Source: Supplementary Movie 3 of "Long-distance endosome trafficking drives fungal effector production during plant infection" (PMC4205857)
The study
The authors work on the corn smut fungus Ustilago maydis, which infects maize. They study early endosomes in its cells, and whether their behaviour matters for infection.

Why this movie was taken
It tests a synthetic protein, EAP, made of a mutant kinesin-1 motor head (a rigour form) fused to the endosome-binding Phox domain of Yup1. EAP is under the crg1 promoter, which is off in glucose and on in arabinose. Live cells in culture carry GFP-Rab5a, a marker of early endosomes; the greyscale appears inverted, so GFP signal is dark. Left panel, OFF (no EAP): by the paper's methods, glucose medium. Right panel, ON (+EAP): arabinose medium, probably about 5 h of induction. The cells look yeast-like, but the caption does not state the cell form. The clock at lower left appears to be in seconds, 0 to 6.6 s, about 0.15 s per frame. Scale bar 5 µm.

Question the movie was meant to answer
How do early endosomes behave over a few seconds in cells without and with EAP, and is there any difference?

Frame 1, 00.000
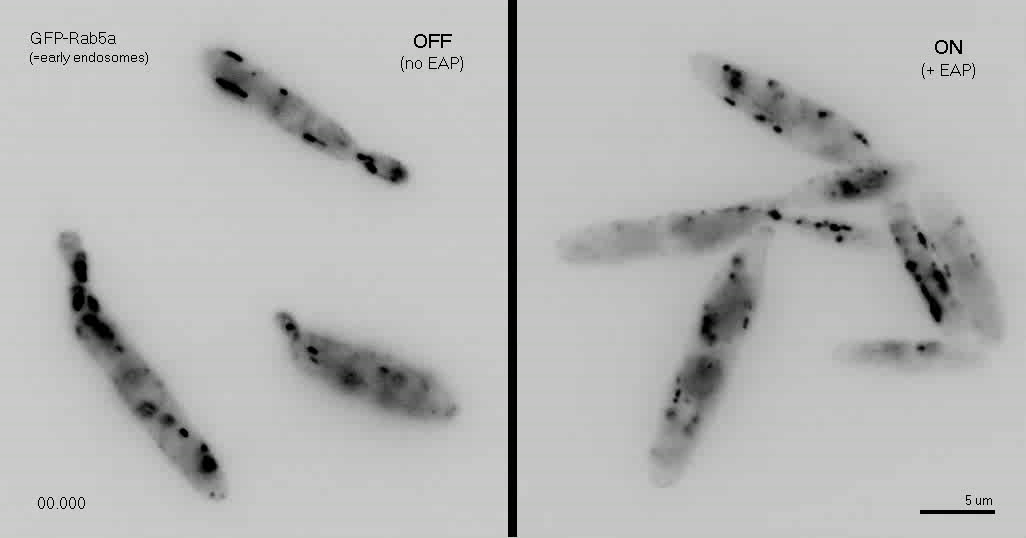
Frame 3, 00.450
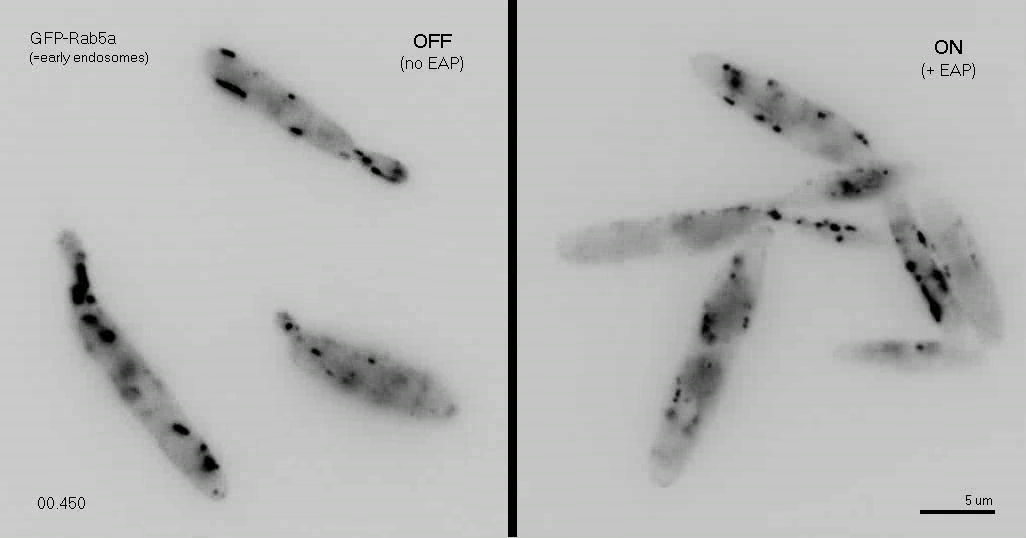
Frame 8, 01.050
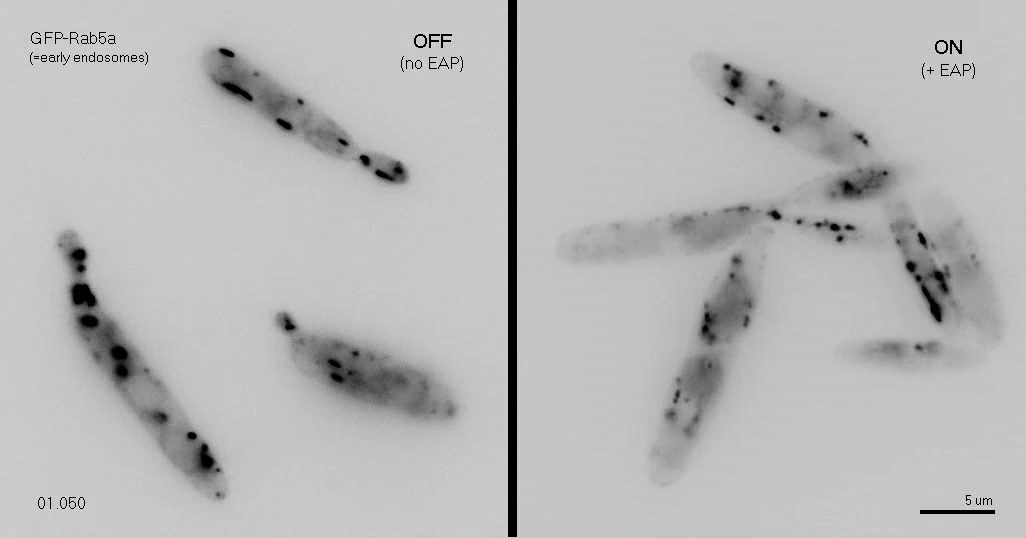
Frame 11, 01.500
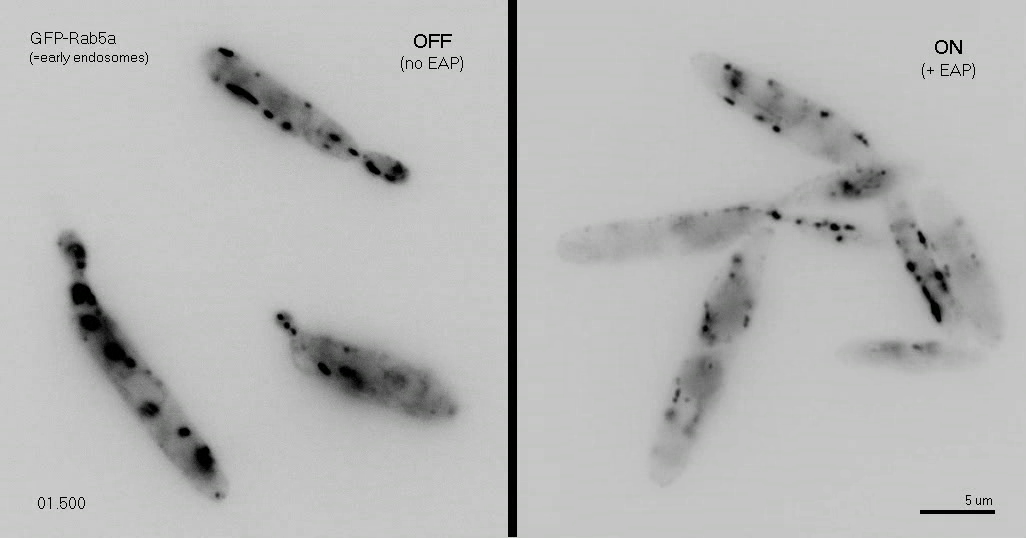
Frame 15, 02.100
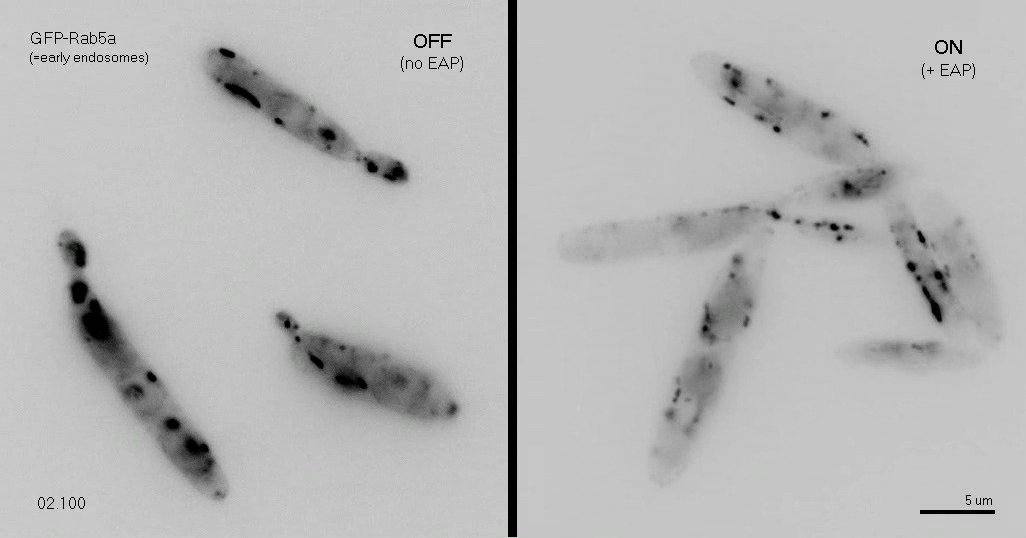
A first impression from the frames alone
Induced cells remain in a star-shaped group, possibly from failed cell separation. Several elongated ON cells meet end to end or end to side near one point, while the three OFF cells lie apart and each has a small bud. Earlier work in U. maydis linked early endosomes to cell separation, including endosomal delivery of the Cdc42 exchange factor Don1, and cells lacking this pathway form branched, unseparated clusters. About 5 h of induction would allow a few divisions, so arrested endosomes may fail to deliver separation factors to the septum. This is one group, and overlap or the carbon source could explain it.

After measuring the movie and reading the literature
Cells with halted endosomes sit in a group
In the single field shown, about eight corn smut cells with halted endosomes lie touching in a partly star-shaped group, but the film cannot show whether they failed to separate, merely touch, or include ordinary budding pairs.

Budding U. maydis cells split by building two septa. Don1, needed for the second, is delivered by moving early endosomes, and don1 or don3 mutants stay joined in tree-like groups. Stopping endosomes with EAP could therefore leave cells joined. The tests that would show this, a wall stain, an arabinose control without EAP, counts over many fields and sonication, cannot be made on this film.

What is seen is one group. About eight cell bodies touch in the ON panel, and the narrow ends of four of eight meet within about 1 um. The other four touch end to end or end to side, so the star is partial. Three of three OFF cells lie apart, each with a bud. The ON arrangement does not change or drift, so the film is one snapshot.

Attachment is not shown. The group merges into one large piece at one threshold and breaks into 5-7 at lower ones. Of eight contacts measured, four are clearly above the higher haze value, two are not safely above it and two are below it. Haze was sampled at only two points. One of the profile minima lay inside a cell and not at a gap. Real mother-bud necks in OFF gave values overlapping those of ON contacts, so this measure cannot separate joined from touching cells. One of eight contacts has a row of endosomes running through it, which an ordinary mother and bud would also give. No contact is shown to have a septum. Crossing of endosomes cannot be used, since they are arrested in ON; the same kymographs show clear tracks in an OFF cell.

The cause is untested. OFF and ON differ in sugar. Other crg1 strains look normal or separate in arabinose, but in complete medium, whereas the motility assay here used nitrate minimal medium, in which this strain may start to form filaments. A crowded field may have been chosen. None of the three other movies opened shows budding cells in culture. Figure 2, Figures 5 and 6, and the text and supplement passages read say nothing about separation under EAP.

I judge touching cells with at least one normal budding pair most likely (about 60%), failed separation from any cause about 35%, and an EAP effect about 20%. The nearest paper opened, PMC7358432, already ties endosome-borne Don1 to separation; only arrest of movement as a sufficient cause would be new, and the primary Don1 paper could not be opened.

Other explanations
(1) Cells left joined after more than one budding round (failed separation), from any cause: about 35%; because of EAP: about 20%. For: polar budding puts narrow ends together; Don1 rides on moving early endosomes and don1/don3 mutants form tree-like aggregates; EAP's Phox domain is expected to bind PtdIns3P, the lipid bound by Don1's FYVE domain. Against: 1 field; only 1 of 8 contacts has in-line endosomes, and that pair could be a normal mother and bud; the lower cell appears to end in its own pole; 5 h allows few divisions. (2) Sugar or medium: about 10% as sole cause. OFF and ON differ in sugar. Other AB33 crg1 strains look normal or separate in arabinose complete medium, but the motility assay here used nitrate minimal medium. (3) Start of filament growth, making the thin right arm an outgrowth rather than a cell: about 10%; AB33 forms hyphae in nitrate medium. (4) Overlap or out-of-focus light at some contacts: likely for the 2 of 8 below haze, possible at others. These rivals are not exclusive.

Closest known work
Nearest opened: PMC7358432 (passages), which states that moving early endosomes deliver Don1 to the fragmentation zone and that don1/don3 mutants grow as tree-like structures. Same: endosome pathway and joined cells. Differs: a separation factor is deleted; endosome movement is not blocked. Left as new: only the untested idea that arresting movement alone gives the same defect. PMC6386918 (passages): review; Yup1-positive endosomes gather at the primary septum; cts1/cts2 loss gives tree-like groups. PMC7999842 (passages): Don3 under crg1 or an inhibitor; aggregates when off, normal in arabinose when on. PMC3879195 (passages): cites Cdc42, Don1 and Don3 in septin ring formation. PMC4148197 (passages): yup1-ts morphology defects, nothing on separation found. PMC4895713 (passages): nothing on EAP or separation found. Not open: PMC2633385 (the primary Don1 paper), and PMC3502212 and PMC126057, ids guessed from memory. Separation defects in yup1-ts and kin3 mutants are memory only; if in print, they would leave less as new.

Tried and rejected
Component count: threshold-dependent, so not proof of attachment. Line profiles: 4 of 8 contacts not clearly above haze, and real OFF necks overlap ON contacts, so the test does not discriminate. Kymographs across contacts: no crossing can be seen in ON because endosomes are arrested; moving tracks are clear in 1 OFF cell. Drift and repeated frames: excluded. Random-arrangement test: not made. My first draft put true attachment at 55-60% and an EAP effect at 35%; the counts do not support that and both are lowered.

